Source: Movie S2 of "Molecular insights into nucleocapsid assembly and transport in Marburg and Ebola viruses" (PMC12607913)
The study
The authors use live-cell imaging of fluorescently tagged viral proteins in cultured human Huh-7 cells to study how nucleocapsids (viral genome plus its coating proteins) of Marburg virus (MARV) and Ebola virus are built and move in the cytoplasm.

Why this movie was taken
It is part of checking the GFP-tagged proteins used as labels. Cells, apparently Huh-7 infected with MARV (multiplicity of infection 1; the short caption does not restate this), express MARV VP35 fused to GFP, a viral protein that is a component of nucleocapsids and also goes to viral inclusion bodies. Nocodazole, a microtubule-disrupting drug, was used (15 µM, added 3 h before imaging according to the methods). Single greyscale panel, presumably the GFP signal; no structures are labelled. The printed clock runs from 0 to 4 min 59 s over 300 frames, about 1 s apart. A scale bar is at bottom left, length not stated. A companion movie uses VP30-GFP.

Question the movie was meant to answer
Where is the VP35-GFP signal, and how, if at all, do the labelled objects move with nocodazole present?

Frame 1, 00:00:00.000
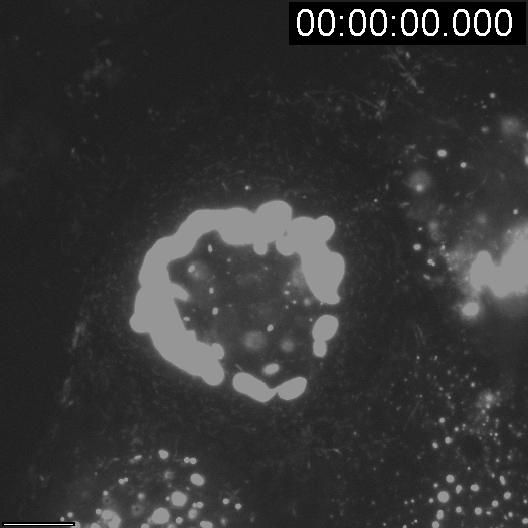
In this MARV-infected cell, VP35-GFP is concentrated mainly in large inclusion bodies packed around what is probably the nucleus, forming a broken ring of lobed, partly merged masses. VP35 is the viral polymerase cofactor and binds the nucleoprotein NP. In filovirus infections generally, NP gathers VP35, VP30, VP24 and polymerase into these membraneless, liquid-like compartments, where viral RNA is made and nucleocapsids assemble. The rounded lobes fit partly fused condensates, though detector saturation hides any internal structure. Small spots inside the ring may be minor inclusions above or below the nucleus.

Outside the ring, the cytoplasm holds faint specks and short thin streaks, some gathered in clusters toward the periphery. Their elongated shape suits single nucleocapsids, rods a little under a micrometre long, but shape alone cannot prove it. Neighbouring cells carry many separate, round inclusions of mixed size, so inclusion size and arrangement vary between cells, perhaps with infection stage or VP35-GFP level.

Earlier work showed that released nucleocapsids travel on polymerizing actin rather than microtubules. Nocodazole should have removed most microtubules, so directed runs by the small objects would argue for microtubule-independent transport. One frame cannot show motion; the coming minutes test that, and whether tagged VP35 reports it.

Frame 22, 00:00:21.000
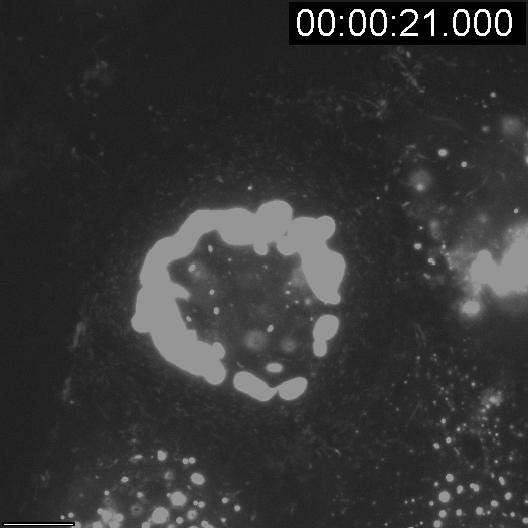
Small VP35-GFP streaks are already running through the cytoplasm around the inclusion ring with nocodazole present, while the large inclusion bodies stay in place. Followed second by second, more than a dozen faint streaks in the band just outside the ring make nearly straight runs, and almost all run along the ring's contour rather than away from it. One beside the ring covers close to half a scale-bar length in 11 s, a few per cent of the bar each second. Movement this straight is more than diffusion would give, and it fits nucleocapsids transported without intact microtubules. Actin is the likely driver, because cytochalasin D but not nocodazole stops MARV nucleocapsids in other work (PMC6923871), but actin is not labelled here.

The perinuclear ring keeps its lobes and gaps, and its slight shift is shared by the spots inside it, so it is not inclusion transport. The free oval inclusion near the lower gap swivels from tilted to nearly level, probably by thermal motion or local flow. A short curved rod comes into view beside the inclusions of the lower-right cell by about 0:09 and stays there, so some rods are held while others run.

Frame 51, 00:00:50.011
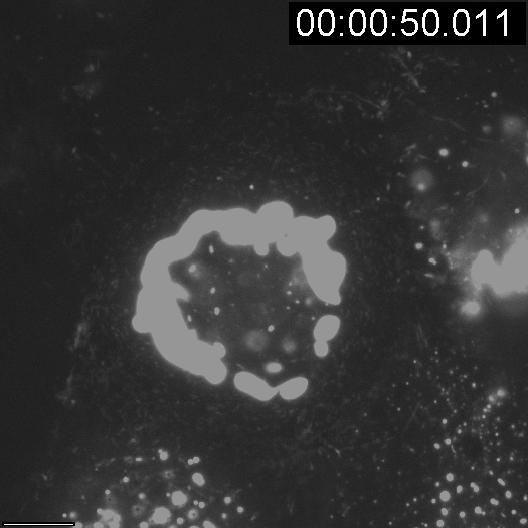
The two VP35-GFP pools stay dynamically distinct: fine streaks keep running around the ring in nocodazole while the large inclusions do not travel. About twenty further runs can be followed here, in both directions around the ring. One streak next to the ring moves about half a scale-bar length in 11 s, roughly a third of a rod length each second. Neighbouring streaks travel opposite ways at the same time, so bulk cytoplasmic flow cannot carry them all; individual propulsion, probably by actin, fits better.

The perinuclear inclusions keep every lobe and gap, and the touching pair at the lower gap does not round up into one body. Liquid-like condensates can relax slowly when large or viscous, so this does not show that they are solid; saturation could also hide internal movement.

Smaller inclusions shift and pivot locally by no more than about their own width. In the lower-right cell, a compact peripheral cluster opens into a bead-like row, and the rod beside the inclusions swings until one end lies against its neighbour. These short, uncoordinated movements suggest jostling or tethering rather than transport.

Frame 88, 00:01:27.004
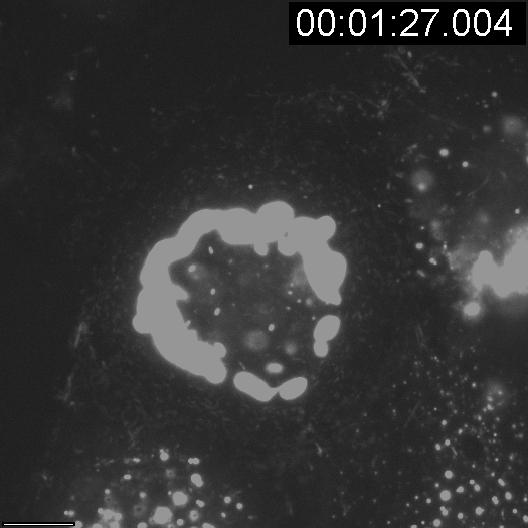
Nucleocapsid-like streaks continue to run along the contour of the ring, with about twenty more runs followed in this interval. One beside the ring covers about 0.4 of a scale-bar length in 12 s. The large inclusions remain fixed, and even the touching pairs keep their necks.

In the lower-right cell, the outer end of the bead-like row blurs from about 1:02 while the nearer beads stay resolved. That end has probably left focus or become crowded; dissolution is not shown. The rod beside those inclusions stays in place, so it is probably tethered or confined.

At the upper-left periphery, two faint patches shift in the same direction, mainly along the margin and mostly by about 1:02, by roughly a third of the scale bar. Their shared displacement suggests that the surrounding cytoplasm or a moving cell edge carries them. That differs from the streaks near the ring, which move independently of one another. Other peripheral clusters stay put, so running, carried and held objects coexist in nocodazole.

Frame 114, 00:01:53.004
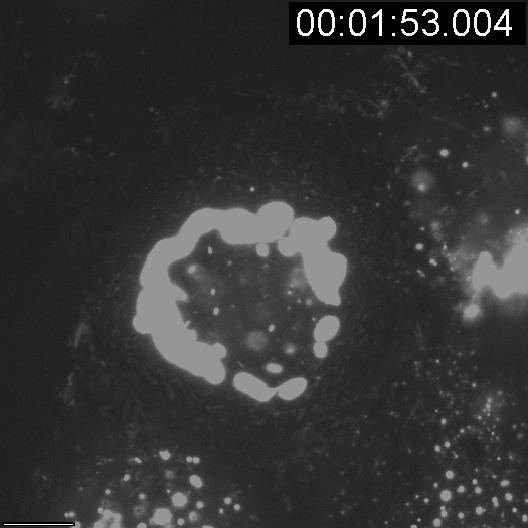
The inclusion ring shows its first structural change: neighbouring inclusions appear to separate. The small lobe hanging from the inner upper edge is a free round body by about 1:41, a cleft opens between the two large lobes to its right, and the neck of the right-hand pair narrows by about a fifth between 1:36 and 1:53. These bodies may therefore be pressed together rather than fully fused. Several contacts loosen together, however, and fine structures at the cell edge and in the lower-right cell lose a little sharpness, so a slow change of focus or cell height could reveal gaps that were already there. I would not call this fission.

Around the ring, small VP35-GFP streaks keep making straight runs along its contour; one covers about half a scale-bar length in 15 s. The left-edge clusters and the rod in the lower gap stay in place. Probable nucleocapsids thus go on moving directionally with microtubules disrupted, while others are held.

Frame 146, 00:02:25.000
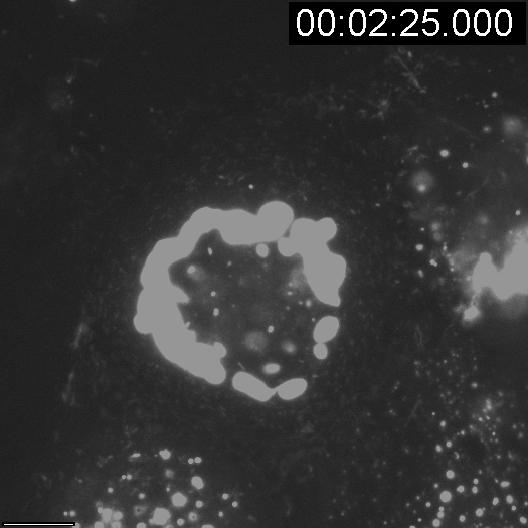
The gaps between the inclusions around the probable nucleus widen further: the inner round body stays free, the cleft broadens and the right-hand neck narrows, while the lower-gap pair still touches. Structures at the cell edge and in the lower-right cell blur over the same period, so part of the widening is probably a slow focus or height change rather than movement apart.

In the cell below, two small inclusions at the right move apart by about 2:17 and come partly back by 2:25. Nearby, one elongated inclusion turns from tilted to level and resolves into two touching spots by 2:20, more likely a pair turning than division. Such reversible motion points to thermal jostling or weak tethering.

In the lower-right cell, the patch that had blurred shows discrete spots again, which favours earlier defocus or crowding over dissolution. The rod beside the inclusions there curls into a hook, so it may be a flexible or composite object rather than one stiff nucleocapsid.

Near the ring, straight runs along the contour continue, though fewer can be followed as the image softens. The left-edge clusters and the lower-gap rod stay put.

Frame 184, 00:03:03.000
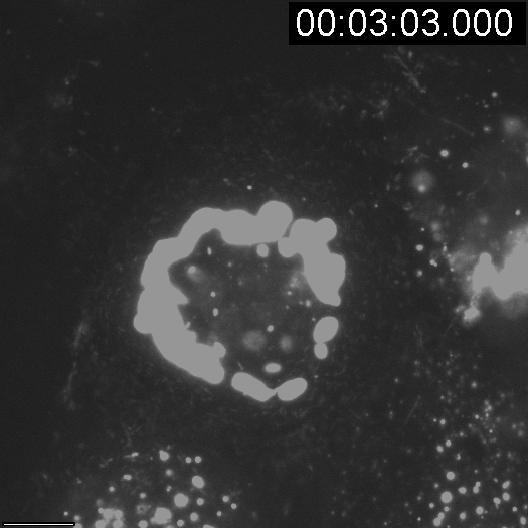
Small VP35-GFP streaks keep travelling along the outside of the ring in nocodazole, while the large inclusions stay put. A row of spots lies just below the lower-gap pair from about 2:32, and one spot can be followed along it for 18 s, over about half a scale-bar length, parallel to the inclusion surface. Several other streaks make similar runs elsewhere around the ring. A shared path hugging the inclusions could be an actin bundle or a thin layer of cytoplasm; the movie cannot tell which. No lobe fuses or divides, and the two bodies at the lower gap still touch without merging.

In the cell below, the right-hand pair comes close at about 2:34 and then draws slightly apart, leaving a clear gap by about 2:44, so its members were not fused. Nearby, the two-spot inclusion looks like one elongated body again at 3:03, which favours a pair turning or changing depth over division. Inside the ring, one out-of-focus inclusion becomes oval and shifts slightly while its larger neighbour holds still, so the motion is local. The left-edge clusters and lower-gap rod remain, so confinement persists too.

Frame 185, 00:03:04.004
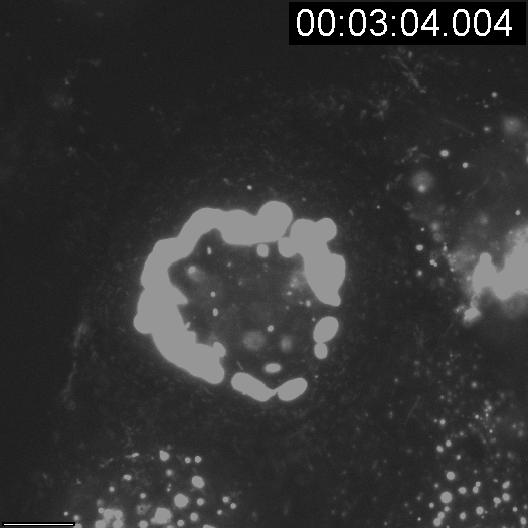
Over this single second, the VP35-GFP inclusions around the probable nucleus do not move. The clefts, the touching pairs and the free inner body keep their positions, as do the dim, out-of-focus inclusions within the ring.

The small objects behave in two ways. The rod in the lower gap and several of the brighter specks can be matched one to one, as expected for confined or paused nucleocapsids. Among the fainter streaks, at least two that have been running along the ring for the past few seconds take another step in the same direction, each by about a third of a rod length. A displacement this small is easily missed in one pair of images; it reads as transport only because the preceding seconds point the same way.

One bright spot to the upper right of the ring shifts by somewhat less than its own width, away from the ring, while nearby specks stay put. Its movement is therefore local, not cell or stage drift, but one step cannot separate transport from diffusion. The round spot could also be a tiny inclusion rather than a nucleocapsid.

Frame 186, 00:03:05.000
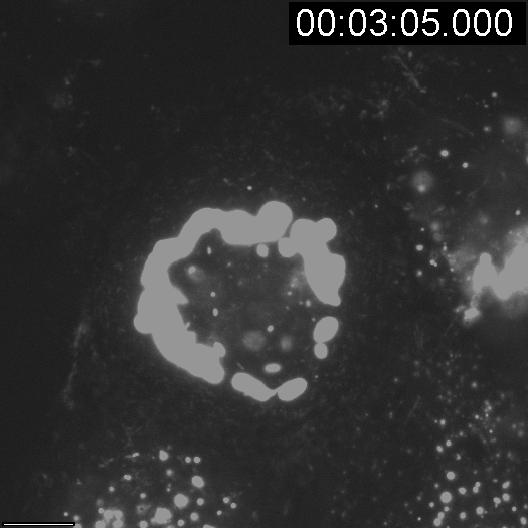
The small VP35-GFP spot to the upper right of the ring reverses: having stepped away from the inclusions in the previous second, it now moves back while its neighbours stay put. A reversal within two seconds favours diffusion or jostling within a confined space over an actin-driven step. It contrasts with the faint streaks beside the ring, where the runs already being followed advance again in the same direction. The confined spot and the running streaks therefore behave as different populations in nocodazole.

In the cell below, the small pair that had separated draws closer again, narrowing its gap without visibly fusing. This fits loosely held neighbours knocked about by thermal motion or local cytoplasmic flow, with no need for microtubule motors.

The inclusions around the probable nucleus do not move; the whole image dims slightly, which makes their clefts look a little wider. The thin rod in the lower gap keeps its position but seems to tilt slightly toward level, as a nucleocapsid tethered or caged there might.

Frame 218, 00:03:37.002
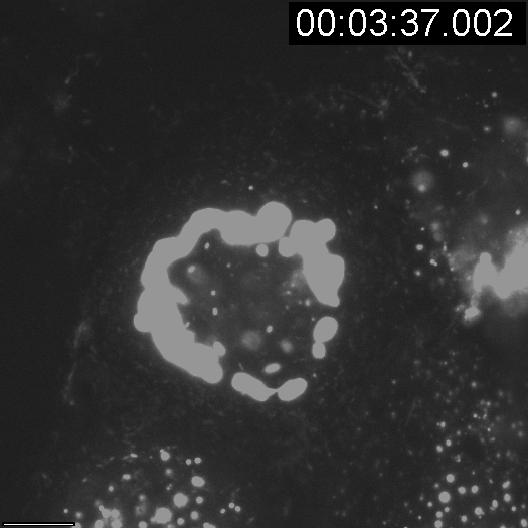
Nucleocapsid-like streaks continue to run along the ring in nocodazole; about a dozen runs can be followed here, and one beside the ring covers about 0.4 of a scale-bar length in 8 s, near the fast end for this cell. The large inclusions hold their arrangement. The clefts between them are at their widest, but the whole image is slightly dimmer throughout this interval and cell-edge structures are blurred, so this need not be real separation.

Smaller inclusions turn and shift locally. The free oval inclusion near the lower gap tilts again, mostly between 3:10 and 3:21, and then roughly keeps that angle. This reverses the swivel seen early in the movie, so the body probably rocks in a soft cage of cytoplasm and is not driven in one direction. In the cell below, a pair at the right side moves up to about one inclusion width in the same direction while closing its gap, which suggests a local flow or tether.

The left-edge clusters and the lower-gap rod persist. The upper-left patch still trails a curved row of specks along what is probably a cell margin, and this row stays put.

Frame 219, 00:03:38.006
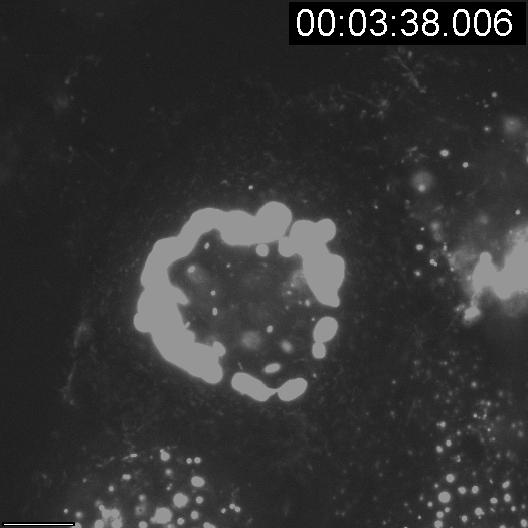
Over this one second the VP35-GFP inclusions around the probable nucleus hold still: every cleft and touching pair persists, and the oval body near the lower gap keeps its new angle. Large bodies packed against one another in crowded cytoplasm would be expected to drift little in this time, so the stillness does not show that they are solid or anchored.

The small objects again fall into two groups. The lower-gap rod, the left-edge clusters and the longer streaks above and to the right of the ring can be matched between frames, as expected for confined or paused nucleocapsids. Beside the ring, two faint streaks that had begun to move in the previous second or two shift again along the contour, each by about a third to half of a rod length, as in the longer runs followed earlier. Other faint specks do not match one to one; the whole image brightens slightly at this moment, so some may only be crossing the visibility limit.

In the cell below, small inclusions barely change. One second alone cannot separate transport from diffusion, but it agrees with the runs already seen in nocodazole.

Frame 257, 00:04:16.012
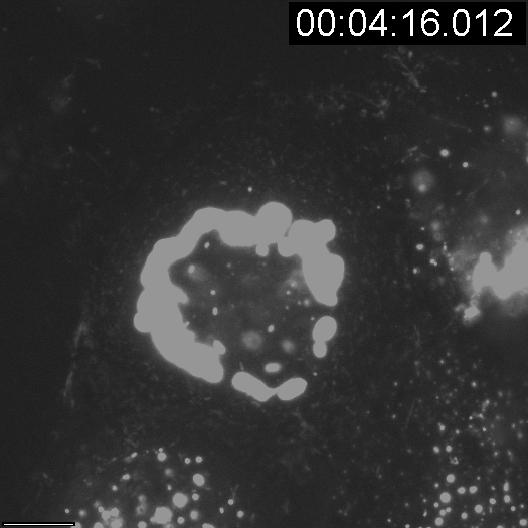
The separate bodies around the probable nucleus come back into contact without visibly merging. The inner round body meets the upper lobe again, the cleft beside it narrows to a slit, and the right-hand pair's neck broadens to nearly its starting width. All these contacts loosened together and now recover together, while blurred structures at the cell edge and in the lower-right cell sharpen again. A slow focus or cell-height excursion could therefore explain much of the cycle, with little real movement of the bodies.

Small VP35-GFP streaks keep running along the ring, including one that covers about half a scale-bar length in 8 s, one of the fastest seen. Nocodazole has not stopped this transport over more than four minutes.

The oval near the lower gap swings back to nearly level, mostly between about 3:46 and 3:55. In the cell below, a trio spreads apart. Such reversible, uncoordinated motion again favours thermal motion or local flow.

The filament-like clusters at the left edge and the longer faint line to the upper right, both present throughout, stay where they are. They are longer than single nucleocapsids and may be several lying in file along a cell edge or actin bundle.

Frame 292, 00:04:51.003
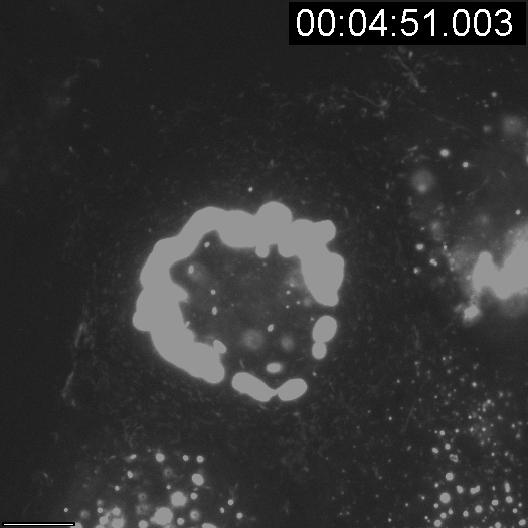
The packed inclusions around the probable nucleus finish closing up. The last trace of the cleft between the two large upper-right lobes disappears at about 4:31 to 4:36, and the neck of the right-hand pair stays broad. Whether the closed cleft is true fusion stays hidden by saturation. Left-edge streaks sharpen at the same time, so a returning focal plane may contribute as much as movement.

Streaks of VP35-GFP continue to make straight runs around the ring, again along its contour, and about seventeen can be followed in these 35 s. One beside the ring covers about 0.4 of a scale-bar length in 10 s. Transport in nocodazole is therefore sustained, not a short-lived remnant.

In the cell below, a touching pair turns from tilted to steep without separating for good, again without directed transport.

The lower-gap rod remains in its place through 4:51, standing steeper than at the start. It is probably tethered at or near the inclusion surface, or caged between the two bodies. The left-edge filament-like clusters persist as well, so objects there are probably held along cortical structures.

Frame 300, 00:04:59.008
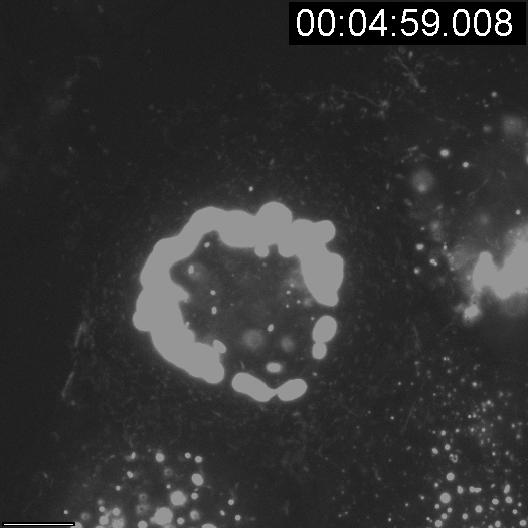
The VP35-GFP inclusions around the probable nucleus hold their arrangement to the end. The right-hand pair is joined by a broad waist and the lower-gap pair by a narrow neck, and the upper-right cleft stays closed. In the cell below, the small inclusions shift slightly without merging, again fitting thermal jostling or local flow.

The thin rod in the lower gap is still in its old position, now steeper than at the start; if it is a nucleocapsid, it has pivoted but stayed confined for five minutes. The left-edge filament-like clusters also persist. Beside the ring, faint streaks are still running along its contour in these last seconds.

Overall, with nocodazole present, VP35-GFP marks large inclusions that stay put, small ones that jostle, and nucleocapsid-like objects, some held and others making straight runs of several seconds at a few per cent of the scale bar per second. Intact microtubules are therefore probably not needed for these runs, if the drug worked as intended. The behaviour is what actin-driven transport would predict, but this movie labels no actin, lacks untreated and actin-inhibited cells, and does not itself show microtubule loss.

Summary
In filovirus infection, NP gathers VP35 and other viral proteins into membraneless inclusions where nucleocapsids assemble. Here VP35-GFP marks large inclusions packed around the probable nucleus of one cell, many separate round inclusions in neighbouring cells, and faint rods and streaks that are probably nucleocapsids.

Around the inclusion ring, faint streaks run throughout the movie with nocodazole present. About 190 straight runs could be followed, nearly all along the ring's contour and about equally in both directions, each usually lasting 5 to 13 s. They cover about 2 to 5% of the scale bar per second, or roughly a third of a rod length. About one in eight of the objects followed for at least 5 s near the ring ran this way; many others stayed nearly in place. Left-edge clusters and a lower-gap rod were held for all five minutes, the rod slowly pivoting.

The large inclusions kept their arrangement. Clefts opened between some of them by 1:53, were widest around 3:05 to 3:37 and closed by about 4:36. Cell-edge structures blurred and sharpened in step, and the image was slightly dimmer from 3:04 to 3:37, so focus and brightness may explain much of this. Smaller inclusions rocked, paired and separated reversibly, as expected from thermal motion or local flow.

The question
The movie answers this largely. Location is clear from 0:00 onward: VP35-GFP is mostly in inclusions, with a weaker pool in small cytoplasmic objects, some rod-shaped and some aligned near cell edges (0:00, 4:59).

Large inclusions barely move and smaller ones jostle without net transport (0:00, 1:27, 3:38, 4:59). Fine objects near the ring move directionally with nocodazole present, from the first seconds to the last. Shuffling the frame order leaves only a handful of such runs, so they are not chance links between specks, and opposite directions side by side exclude bulk flow as the sole cause. In other work nocodazole leaves MARV nucleocapsid movement unaltered, with a mean speed of 334 nm/s, whereas cytochalasin D arrests it (PMC6923871). If the scale bar is 10 µm, which is not stated, the runs here are near 0.4 µm/s. A companion movie of cytochalasin D-treated transfected cells showed no such runs by the same criteria, but it is a different system with no printed clock. The tagged VP35 thus appears to report transport that does not need intact microtubules. Actin as the driver is supported by other work, not shown here; untreated and actin-inhibited infected cells, an actin label and a check of microtubule loss would be needed.

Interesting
1. Runs follow the ring's contour and seldom lead away from the inclusions. Nucleocapsids may use circumferential actin around the nucleus and inclusions, or be confined to a thin layer of cytoplasm. The geometry is fairly certain; the cause is a guess. Co-imaging actin in cells with scattered inclusions would test this.

2. Inclusions touch without visible coalescence. They may be viscous or gel-like, or have surfaces that resist fusion. Confidence is low, because saturation and focus obscure the contacts. Unsaturated z-stacks, photobleaching recovery and an NP label would test this.

3. Neighbouring cells organise inclusions differently: one has large bodies crowded around the probable nucleus, others many small round ones. The difference is clear; its cause is not. Infection stage, VP35-GFP level or microtubule loss could contribute. Following single cells from early infection, with and without nocodazole, would separate these.

4. Filament-like VP35-GFP clusters persist at the left edge (0:00, 1:27, 4:59), although blurred mid-movie. They could be nucleocapsids held along cortical actin or at budding sites. Persistence is fairly certain; identity is a guess. Co-imaging actin and VP40, with correlative electron microscopy, would test it.

